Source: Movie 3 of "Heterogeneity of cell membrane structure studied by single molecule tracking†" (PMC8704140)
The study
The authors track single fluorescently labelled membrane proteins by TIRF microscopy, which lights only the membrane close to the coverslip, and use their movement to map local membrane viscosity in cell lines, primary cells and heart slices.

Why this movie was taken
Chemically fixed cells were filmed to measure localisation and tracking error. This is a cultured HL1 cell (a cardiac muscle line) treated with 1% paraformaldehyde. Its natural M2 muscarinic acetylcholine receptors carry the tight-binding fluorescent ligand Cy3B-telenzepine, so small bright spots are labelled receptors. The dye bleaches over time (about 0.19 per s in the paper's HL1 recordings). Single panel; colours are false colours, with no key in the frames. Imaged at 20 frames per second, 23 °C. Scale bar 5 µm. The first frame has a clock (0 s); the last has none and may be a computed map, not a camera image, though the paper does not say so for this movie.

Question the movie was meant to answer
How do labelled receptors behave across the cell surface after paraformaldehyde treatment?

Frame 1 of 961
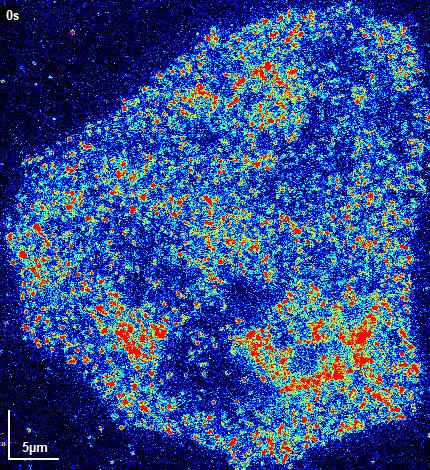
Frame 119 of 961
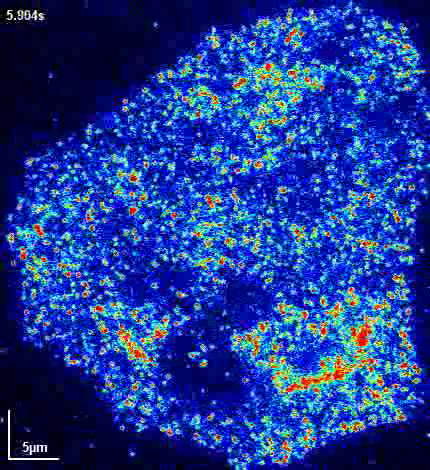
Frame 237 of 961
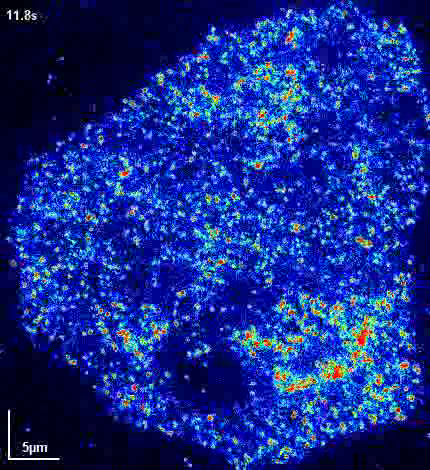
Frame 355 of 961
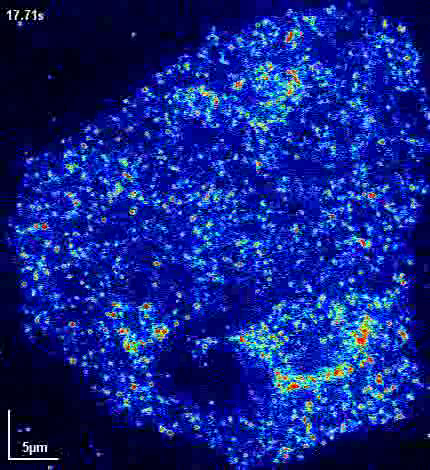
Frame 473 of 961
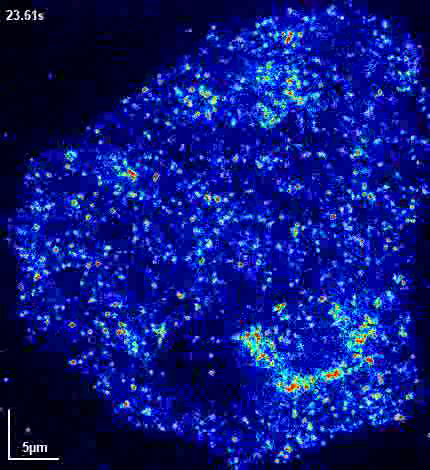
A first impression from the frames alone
The raw receptor pattern seems to turn over inside the later mobile domain before any trace is drawn. Seen: bright groups in the upper part of the domain are present to about 4 s and weak by about 6.6 to 8 s. The bright spots in its left lobe are rearranged between samples about 0.5 to 1.4 s apart (frames 455, 473, 482, 509), while the lower limb keeps its outline. Inference: this fits receptors moving in the domain during the first half, and it does not depend on track linking. Blinking, bleaching and compression could produce some of it, and the comparison was made by eye.

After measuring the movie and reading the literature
Receptors keep moving in unfixed membrane islands
In one fixative-treated heart-muscle cell, receptors inside two patches of membrane rearrange within a fraction of a second from the start of the film while similarly bright membrane around them stays frozen, which confirms without tracking what the authors already reported as incomplete fixation.

Not tested, first: nothing here shows why two islands escaped fixation. There is one fixed cell, no film of it before paraformaldehyde, and no marker of fixative access, membrane height or actin.

A cell soaked in paraformaldehyde should be a still picture. In this HL1 cell most labelled M2 receptors are still, but two islands are not. The first reader suspected this from raw images alone, and the pixels bear it out.

I asked how long each piece of membrane remembers its own pattern. After one second the lower island keeps a correlation of 0.08, while the bright band beneath it keeps 0.74 and the V-shaped patch 0.70. Brightness does not explain it: 16 of 16 island windows lie at or below 0.19, and none of 567 matched windows outside falls below 0.41. Non-overlapping windows agree. Drift is 0.1 pixel or less, luminance alone agrees, and kymographs show wandering paths inside and straight lines outside. The loss is there in 6 of 6 epochs from frame 1. Three of three unfixed or simulated movies lose their pattern in the same way. The stated refutation therefore fails.

Some results cut the other way. The upper island is less clean: its windows reach 0.36, and one of 736 matched outside windows is as low. Some spots inside it are stuck. The decay is not exactly that of free diffusion. The left tip of the band is intermediate. The fading of bright groups at 4-8 s also happens in frozen membrane and should be dropped.

The explanation is already published. The Movie 3 caption and Results describe sealed-off islands where receptors still diffuse, and Fig. 1C maps the same two. Residual mobility after PFA alone is known. What is added is a check that does not depend on linking spots.

One leftover is a lead only. Island receptors read 0.30-0.34 um2/s, against 0.09 in one live HL1 cell and a published 0.126. Vesicles raised with PFA and DTT also show faster receptors, so loss of the cortex is possible. But the estimator fails on late, sparse simulated frames, the paper gives conflicting frame rates, and only one cell of each kind was compared.

Verdict: observation confirmed, interpretation supported for this cell, finding in the source paper.

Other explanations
Bleaching and blinking alone: would act on frozen membrane too, which keeps about 0.7; mean intensity falls to 0.45-0.62 in the islands and 0.37-0.56 outside. 0.01.
Weak signal or compression: brightness and contrast matching and luminance alone argue against it. 0.02.
Drift: 0.1 px or less. Under 0.01.
Unbound label or labelled vesicles near the coverslip: continuous paths and frequency dependence disfavour fast solution exchange; not excluded by an independent marker. 0.02.
Within the best explanation, membrane shielded from PFA and membrane freed from the cortex by PFA are not separated by these data.

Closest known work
Nearest: PMC8704140 (source, opened): same cell, islands and conclusion by tracking. Left as new: only a tracking-free check and its timing from frame 1.
PMC5051640 (opened): FRAP shows residual LYVE-1 mobility after PFA alone, citing Tanaka et al. 2010; no islands beside frozen membrane in the passages read.
PMC6460894 (opened): tracking during 4% PFA; 97% of a transmembrane probe immobile, about a third of a GPI-anchored protein mobile; depends on protein type.
PMC3605596 (opened, passages): live HL-1 M2 at 0.126 +/- 0.013 um2/s, 10 cells.
PMC5579168 (opened, passages): receptor diffusion in the plasma membrane 4-5 times slower than in PFA/DTT-induced vesicles; other receptor and system.
Tanaka et al. 2010 Nat Methods: cited by these, not opened.

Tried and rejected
Fading of bright groups at 4-8 s as evidence: rejected, frozen patches fade too.
Exchange across island edges from intensity loss: inconclusive, 0.45-0.62 inside and 0.37-0.56 outside.
Growth of the low-memory area (4327 to 5366 px lower, 9312 to 10695 px upper): not claimed, weaker signal also lowers correlation.
Upper island larger in correlation (10029 px) than in the red map (3400 px): noted only, thresholds are not equivalent.
Change of diffusion with time: not claimed, upper-island medians 0.29, 0.35, 0.22.
Diffusion estimates after frame 500 in the control movies: rejected, the simulation fails there.

